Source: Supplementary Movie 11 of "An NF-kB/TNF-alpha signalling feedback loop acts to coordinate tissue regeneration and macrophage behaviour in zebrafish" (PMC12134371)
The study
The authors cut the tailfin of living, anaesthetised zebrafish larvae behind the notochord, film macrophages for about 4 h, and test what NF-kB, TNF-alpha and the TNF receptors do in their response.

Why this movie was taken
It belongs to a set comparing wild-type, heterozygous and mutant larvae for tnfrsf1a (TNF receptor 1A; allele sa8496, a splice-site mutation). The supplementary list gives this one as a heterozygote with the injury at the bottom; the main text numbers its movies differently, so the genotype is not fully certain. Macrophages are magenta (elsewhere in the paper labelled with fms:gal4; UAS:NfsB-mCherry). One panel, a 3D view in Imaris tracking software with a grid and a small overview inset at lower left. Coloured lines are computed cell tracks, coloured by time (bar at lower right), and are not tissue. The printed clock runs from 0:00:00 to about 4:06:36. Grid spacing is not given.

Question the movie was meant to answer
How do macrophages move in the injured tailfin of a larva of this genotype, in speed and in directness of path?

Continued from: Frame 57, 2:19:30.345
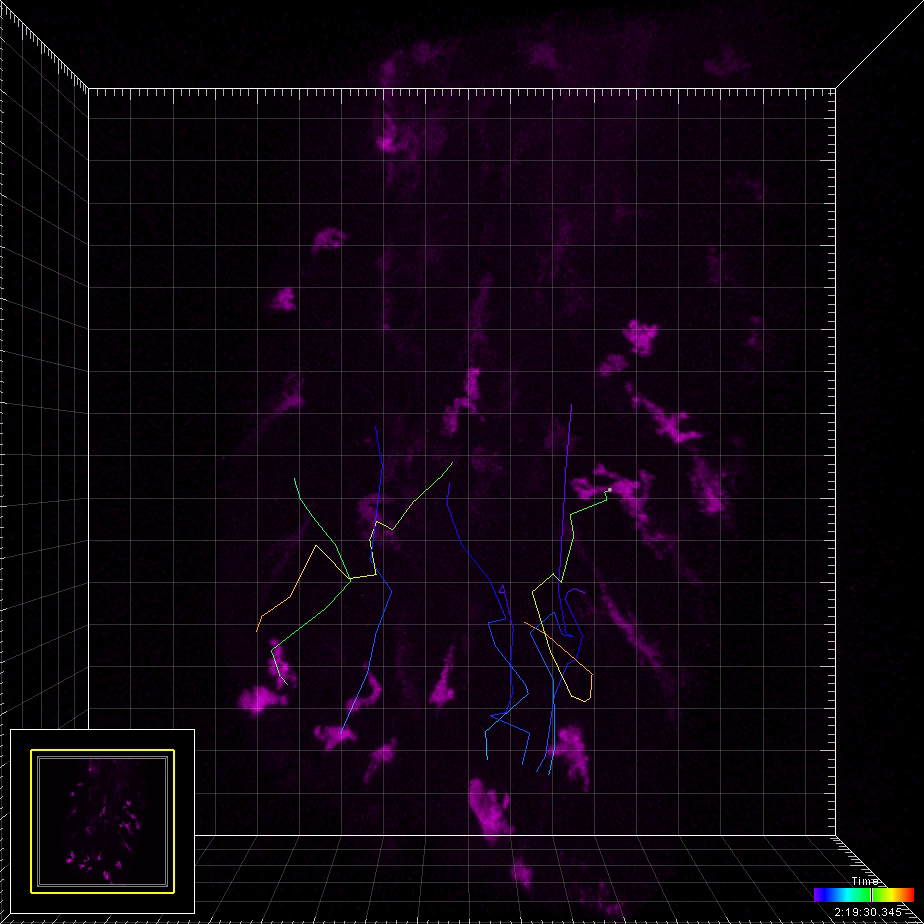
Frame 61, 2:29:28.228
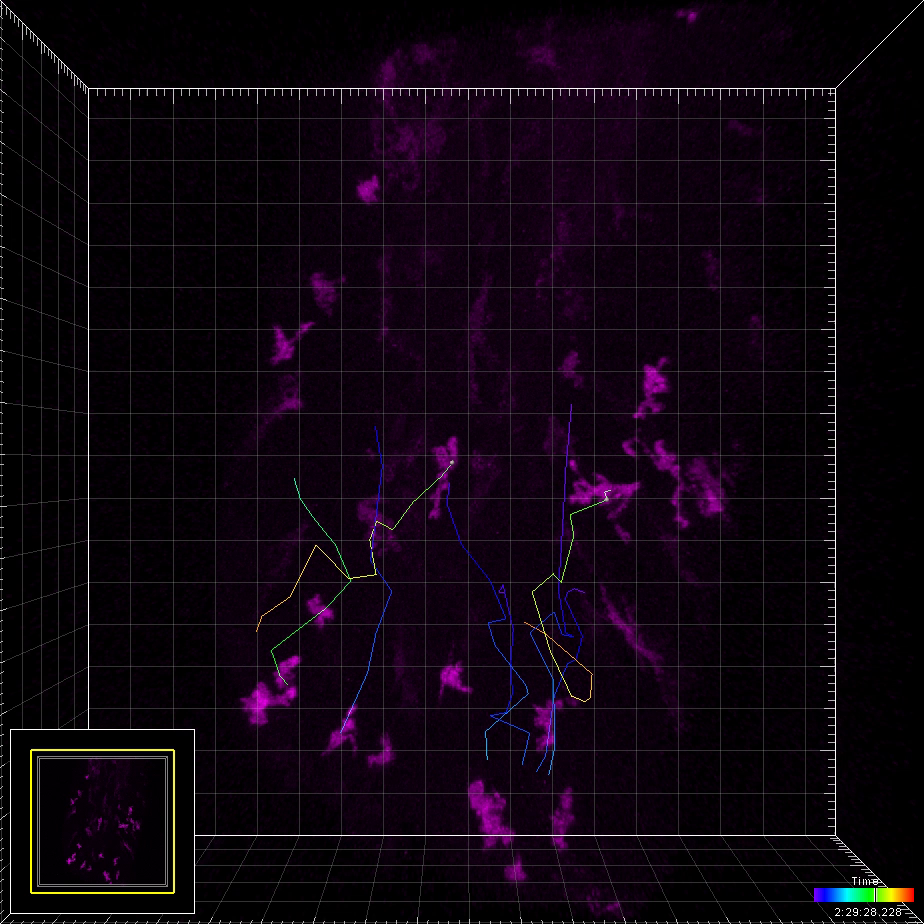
Macrophages are still being supplied from the trunk while those near the cut disperse in opposite directions. Three proximal cells on one flank each crawled about one grid square distally, and a new labelled cell appeared far upstream. The midline macrophage stretched along the tail axis, then extended a thin process ahead of its body, as if probing before committing. A tracking spot appears on it only now, so its long, fairly direct approach is missing from that track.

The large flank macrophage briefly gathered into one inward front, then branched again with little net travel, fitting competing protrusions.

Near the cut, the curved macrophage probably rounded up and retreated about two squares toward the trunk. On the opposite side, one profile resolved into two bodies, one moving distally and the other inward and slightly trunkward; separation of overlapping cells seems likelier than division. Opposite headings so close together suggest cell-specific responses or local cues, rather than one shared gradient. The formerly tracked flank cell now touches or overlaps its rounded neighbour.

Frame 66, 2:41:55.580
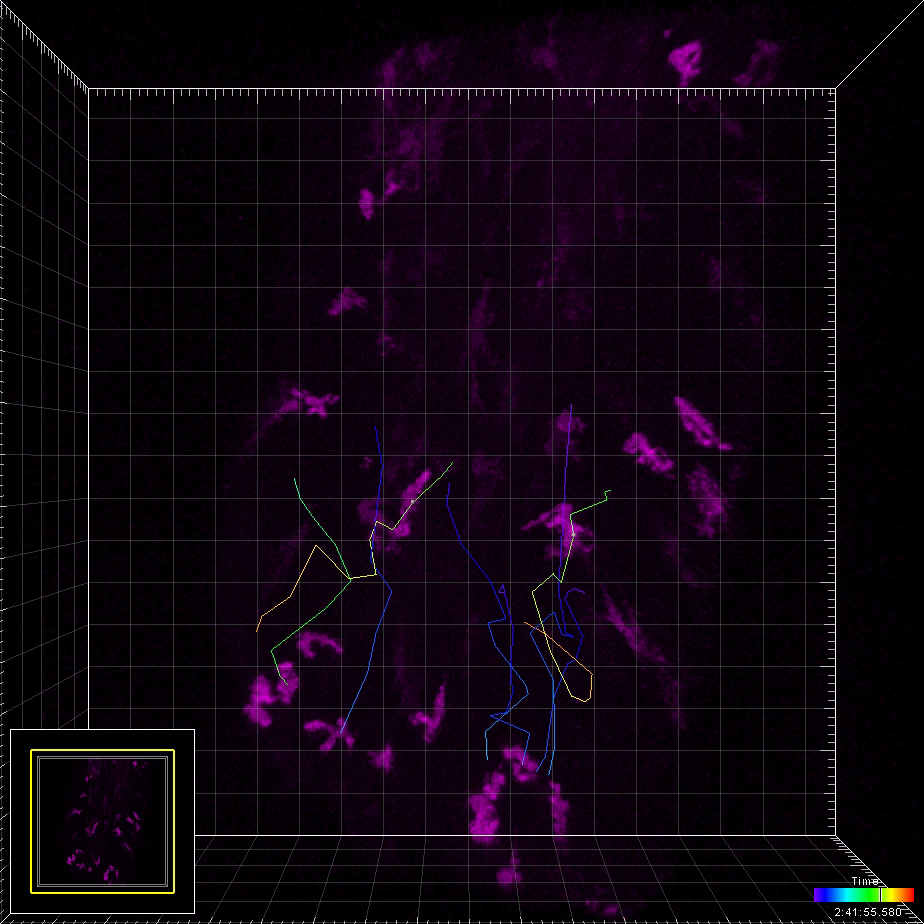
Macrophages have swung back toward the cut, so the opposite headings I described last time were partly brief excursions. The cell that had probably retreated spread arms and came over a square distally, then curled and slid about half a square trunkward, so it kept little ground. A compact neighbour nearer the midline stretched along the tail axis and moved less than a square distally. The one that had drifted slightly trunkward moved just over a square distally and now sits between two cells nearest the wound. This weakens my case against a shared gradient: a weak, noisy cue could produce both headings.

The large branched flank macrophage finally gained ground, crawling inward and then distally while keeping side arms, so branching does not prevent travel. The midline cell drew in its thin process, elongated and advanced about one square toward the flank. Tracking spots follow both.

One flank macrophage crawled onto a faint, stretched cell, and two brighter cells entered from the trunk, so recruitment persists. Only two new images fall in these 12 minutes, so short reversals like these are coarsely sampled.

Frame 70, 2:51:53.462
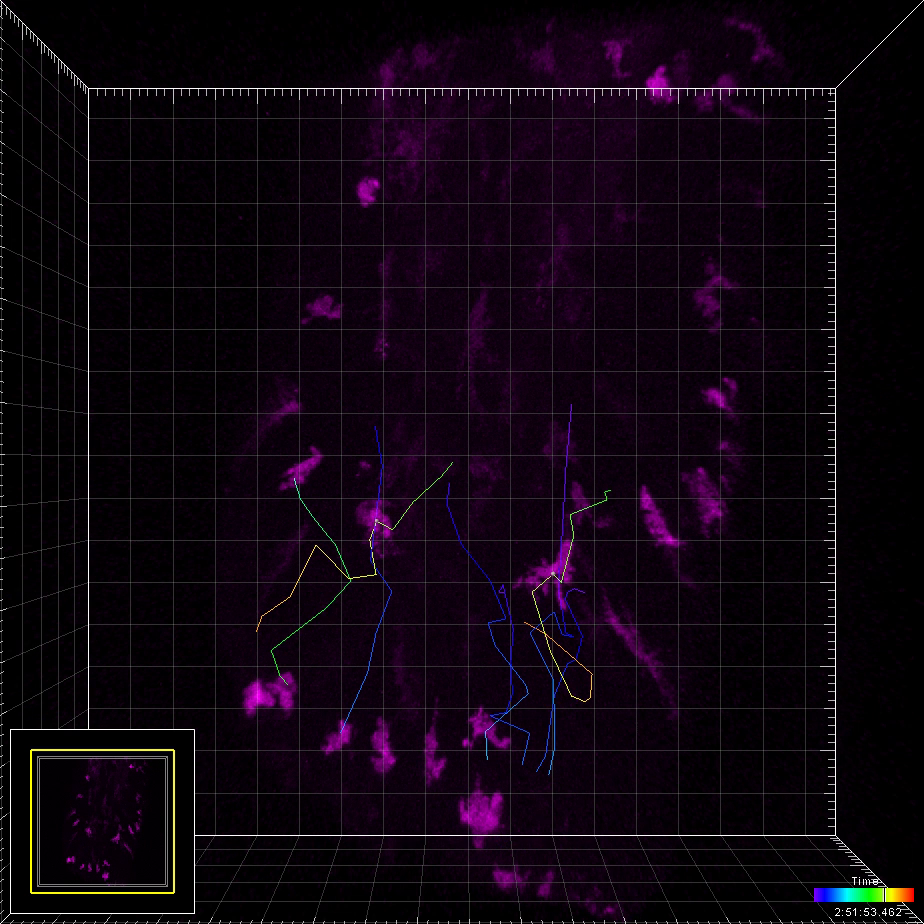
Macrophages are still crawling toward the cut along the flanks, while several near it have spread into a loose row, about one grid square apart. That could reflect a shared boundary, a common cue level or mutual spacing, or simply chance. The cell that had stretched along the tail axis continued distally and joined the row. The curved macrophage, probably the one that had retreated, moved nearly two squares inward from the flank, then probably overlapped a row member, since it is no longer separate. One distal cell crawled nearly two squares farther, but the macrophage between the two cells nearest the wound shifted about a square sideways and slightly trunkward, so the swing toward the cut was not uniform.

The tracked flank cell advanced as one front, then re-branched and slowed. The tracked midline cell shortened onto a faint rounded one; its spot can no longer be assigned confidently.

On one flank, a macrophage crawled about 1.5 squares off the faint, stretched cell, again leaving it in place. On the other, one stretched distally and its rear caught up, while its neighbour apparently went distally, then reversed. More cells are visible proximally, consistent with continuing supply.

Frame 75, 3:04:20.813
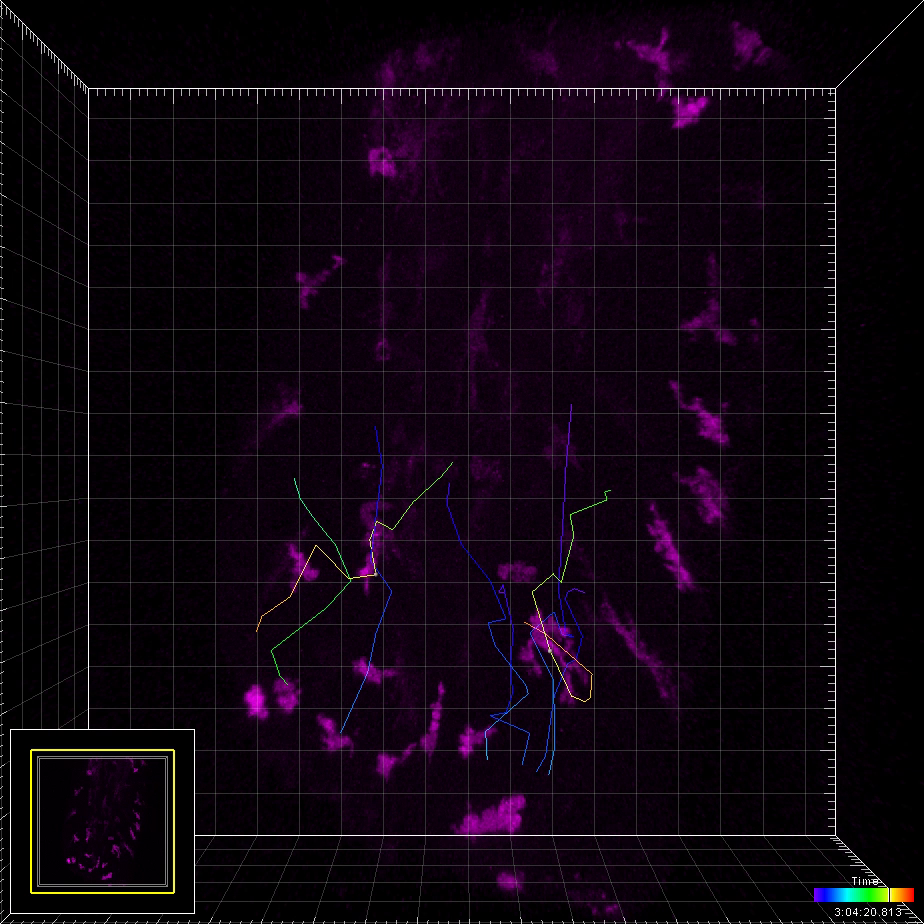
Macrophages are continuing toward the cut along the mid-fin and flanks, while the loose row near it has broken up, so it was probably a chance or passing alignment and not a stable boundary. One macrophage there appears to have stretched and crawled nearly two grid squares trunkward; another drew out along the tail axis, and a compact body resolved between them. This fits the earlier overlap coming apart, although exact identities are uncertain. The large cell nearest the wound briefly extended a trunkward process, then withdrew it and spread sideways, so it samples without leaving.

The tracked midline macrophage crawled off the faint rounded cell, making its track assignable again. The other tracked macrophage apparently advanced about two squares, but a separate body now lies behind it; the spot may have switched cells, making speed and directness there unreliable.

One flank macrophage advanced over two squares. On the same flank, two more proximal cells shifted slightly trunkward, while opposite them cells still arrived distally, so recruitment continues unevenly.

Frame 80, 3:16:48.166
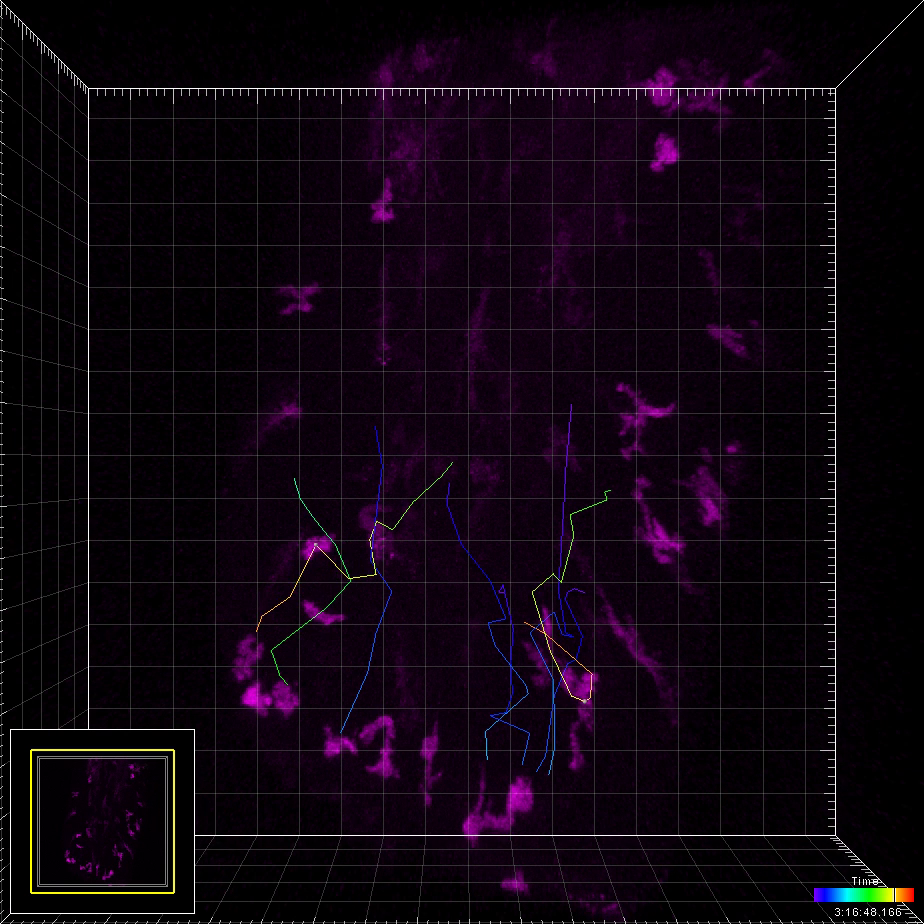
Macrophages are still travelling toward the cut, but those near it are now redistributing sideways. The tracked midline macrophage turned toward the flank and slightly trunkward, covering about 1.5 grid squares. Ahead of it, an untracked cell stretched and crawled over two squares to the rounded pair, which stayed put; perhaps that site holds debris or a local signal. Yet another macrophage from closer to the cut moved about 1.5 squares flankward and back toward the trunk, so cells do not share one heading.

One cell probably crawled onto the large macrophage nearest the wound, giving a two-armed outline; a new extension of the large cell would look similar. In the other tracked group, the spot advanced distally, then slowed, while a thin profile appeared beyond it. The separate body behind it followed distally, so overlapping cells still blur that track.

On the opposite flank, one macrophage moved inward about 1.5 squares and branched, while more proximal cells advanced about one square each, so supply persists past three hours. The faint, stretched cells stayed in place.

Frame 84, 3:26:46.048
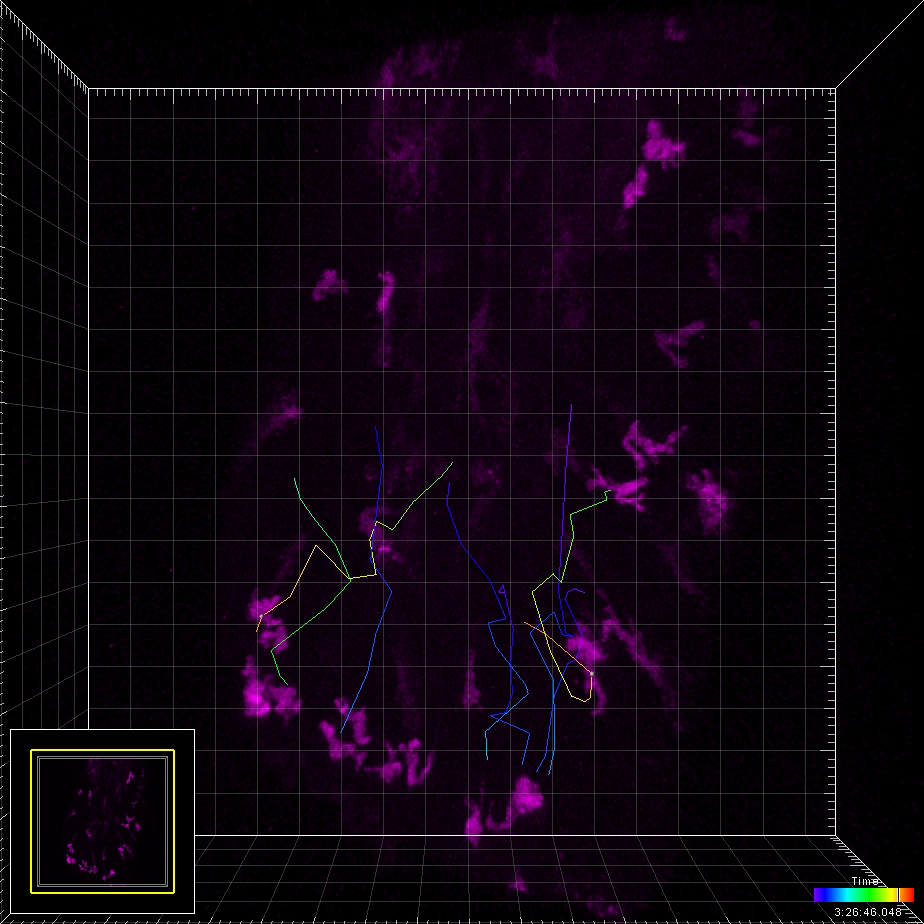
Macrophages are now gathering at the flank site near the cut while others still arrive from upstream, so supply and local wandering continue together past 3 h 20 min. The tracked flankward cell crawled about two grid squares outward and distally along its drawn path, stretching on the way, and stopped near the rounded pair. A second body now lies against it, probably the untracked neighbour, and another flank cell seems to have joined the pair. A local cue or debris there would explain repeated arrivals, but crowding by chance would too.

The other tracked macrophage reversed, carrying its body about a square trunkward; the thin profile beyond it shortened step by step and drew back with it, as a retracting extension or a trailing rear would. Near the cut, two neighbours merged into one outline, while the two-armed outline nearest the wound now looks like two bodies joined by a thin bridge, favouring two cells.

Proximally, one macrophage advanced two squares distally and two others about one; several flank cells turned inward instead.

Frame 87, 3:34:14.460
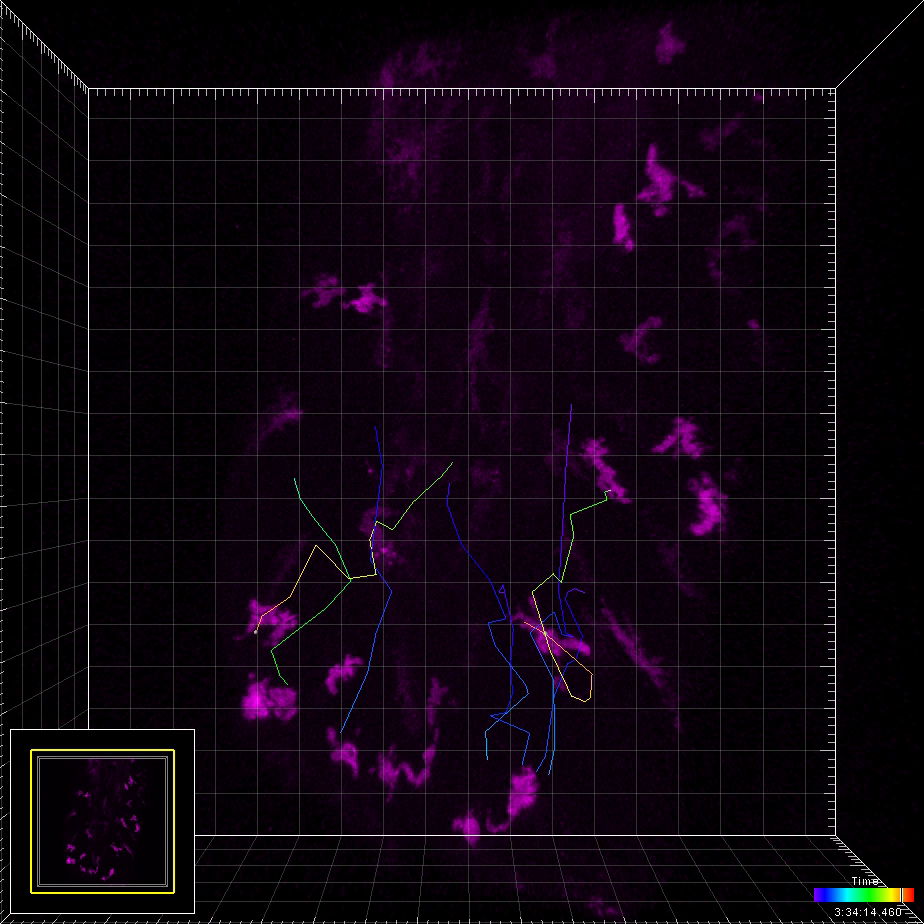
Macrophages keep moving toward the cut from upstream, but close to it they are separating and pulling back, so the gathering I described last time is limited to one flank. There, the tracked macrophage barely moved and remains pressed against or overlapping its neighbour, while the rounded pair beyond them only grew more compact. The other tracked cell continued its reversal: its distal end has withdrawn, and it now stretches as a single front about 1.5 grid squares farther inward and trunkward along its drawn path, leaving the faint, stretched cell in place.

Near the wound, a forked outline resolved into two bodies, one about 1.5 squares trunkward, so it was probably overlapping cells. Another macrophage gained a long trunkward arm, or was joined by the thin cell no longer visible beside it. The bridge between the two cells nearest the cut is breaking, supporting two cells.

Proximally, two macrophages advanced about one square; others turned sideways or reshaped. All these changes fall between two successive images about six minutes apart, so the order of steps within them is not seen.

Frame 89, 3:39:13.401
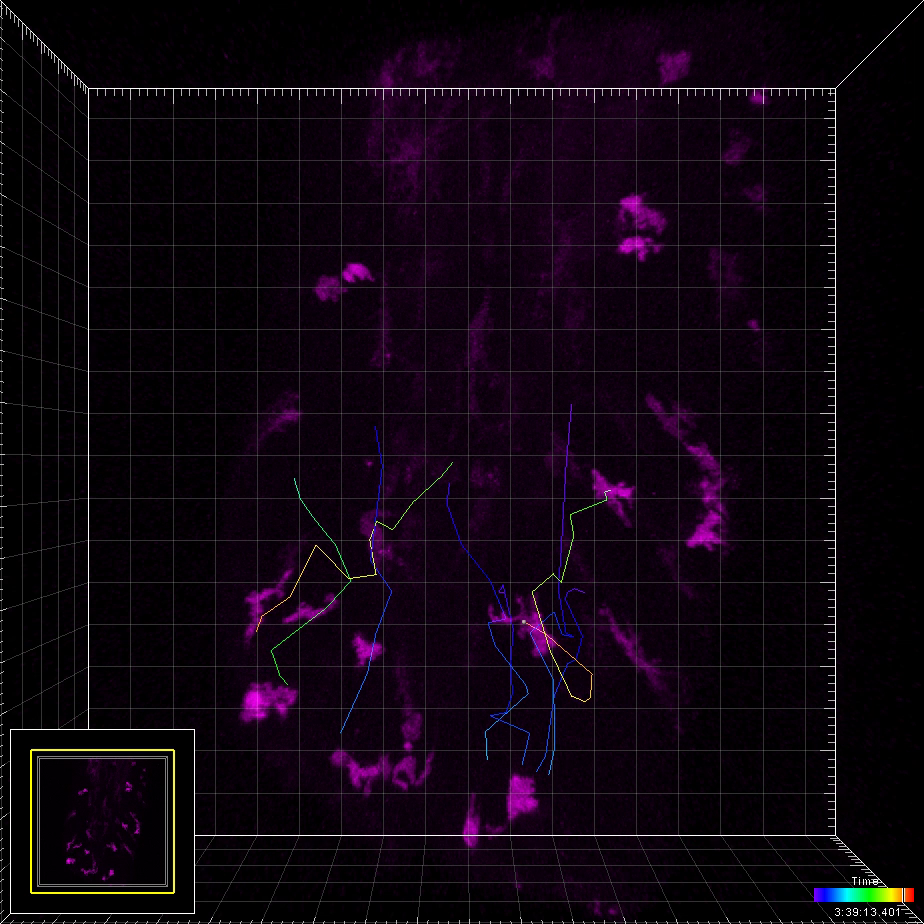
Macrophages are still supplied along one flank, while those near the cut mostly separate and reshape. On that flank, one cell apparently crawled about two grid squares distally and now trails two others almost end to end, each of which advanced by about a square or less. They may share an easier tissue path or follow one another, but depth overlap could also make the chain. Farther upstream, one macrophage moved about a square distally to sit beside a neighbour. On the opposite flank, two cells drew in their arms and gained no ground.

The formerly tracked compact profile opened into two elongated bodies, so that gathering was at least partly overlapping cells. The other tracked macrophage extended inward, or a second cell emerged there; its spot lies between two parts, so its speed is uncertain.

Nearest the cut, the bridge has broken to a small remnant, supporting two cells. The long trunkward arm is gone and a separate thin body lies nearby, favouring a joined thin cell. Two neighbours now touch or overlap, while the rounded pair stayed put.

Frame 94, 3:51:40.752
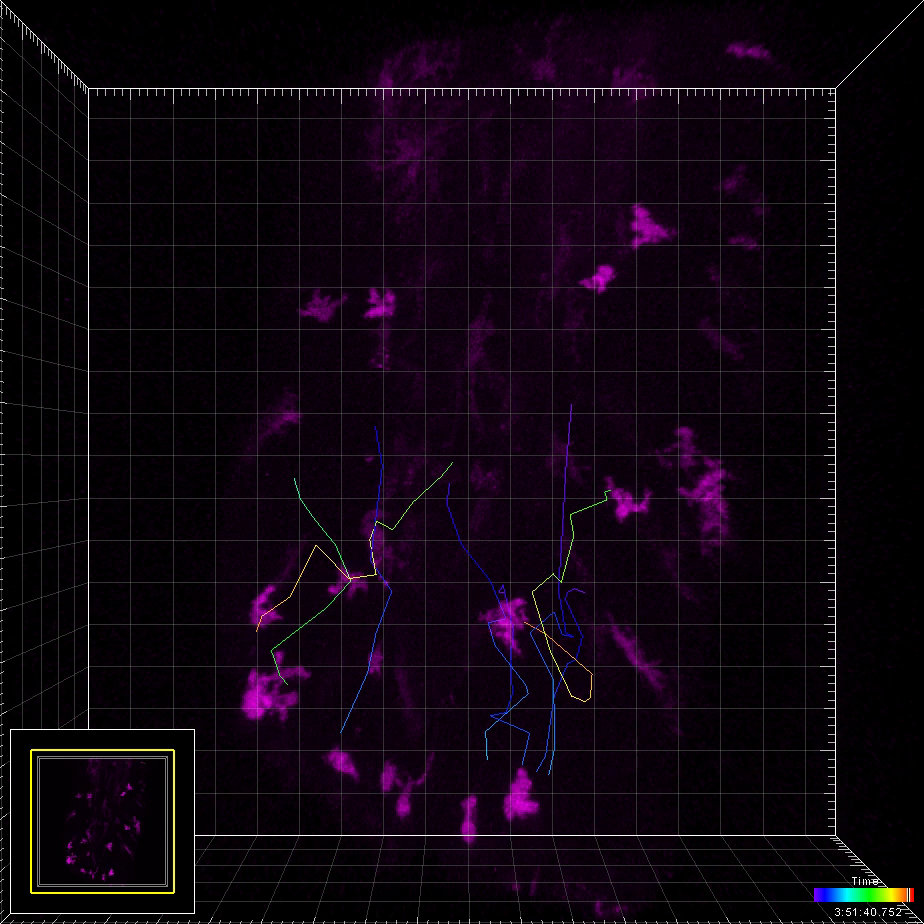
Macrophages on both flanks bunch, separate and re-branch with little net advance, although another labelled cell has appeared at the trunk end, so supply has not visibly stopped. The end-to-end chain closed up when its rear cell reached the others, while its distal end drew back slightly; the cells gained no ground, which weakens my suggestion of a shared easy path. Two proximal macrophages on the opposite flank overlapped, then parted about half a square farther distally. One of another pair crawled about a square inward and distally, so recruitment continues unevenly.

Near the cut, one macrophage stretched toward the rounded pair and probably joined it, since that group has now sprouted arms. Another crawled inward from the same flank, and a thin cell apparently retreated about 1.5 squares trunkward, so that site gains and loses cells. Nearer the wound, the linked outlines resolved into compact, separate bodies.

The two parts flanking the last tracking spot have merged into one many-armed outline, either one macrophage gathering itself or two overlapping. Its track has ended, leaving this unmeasured.

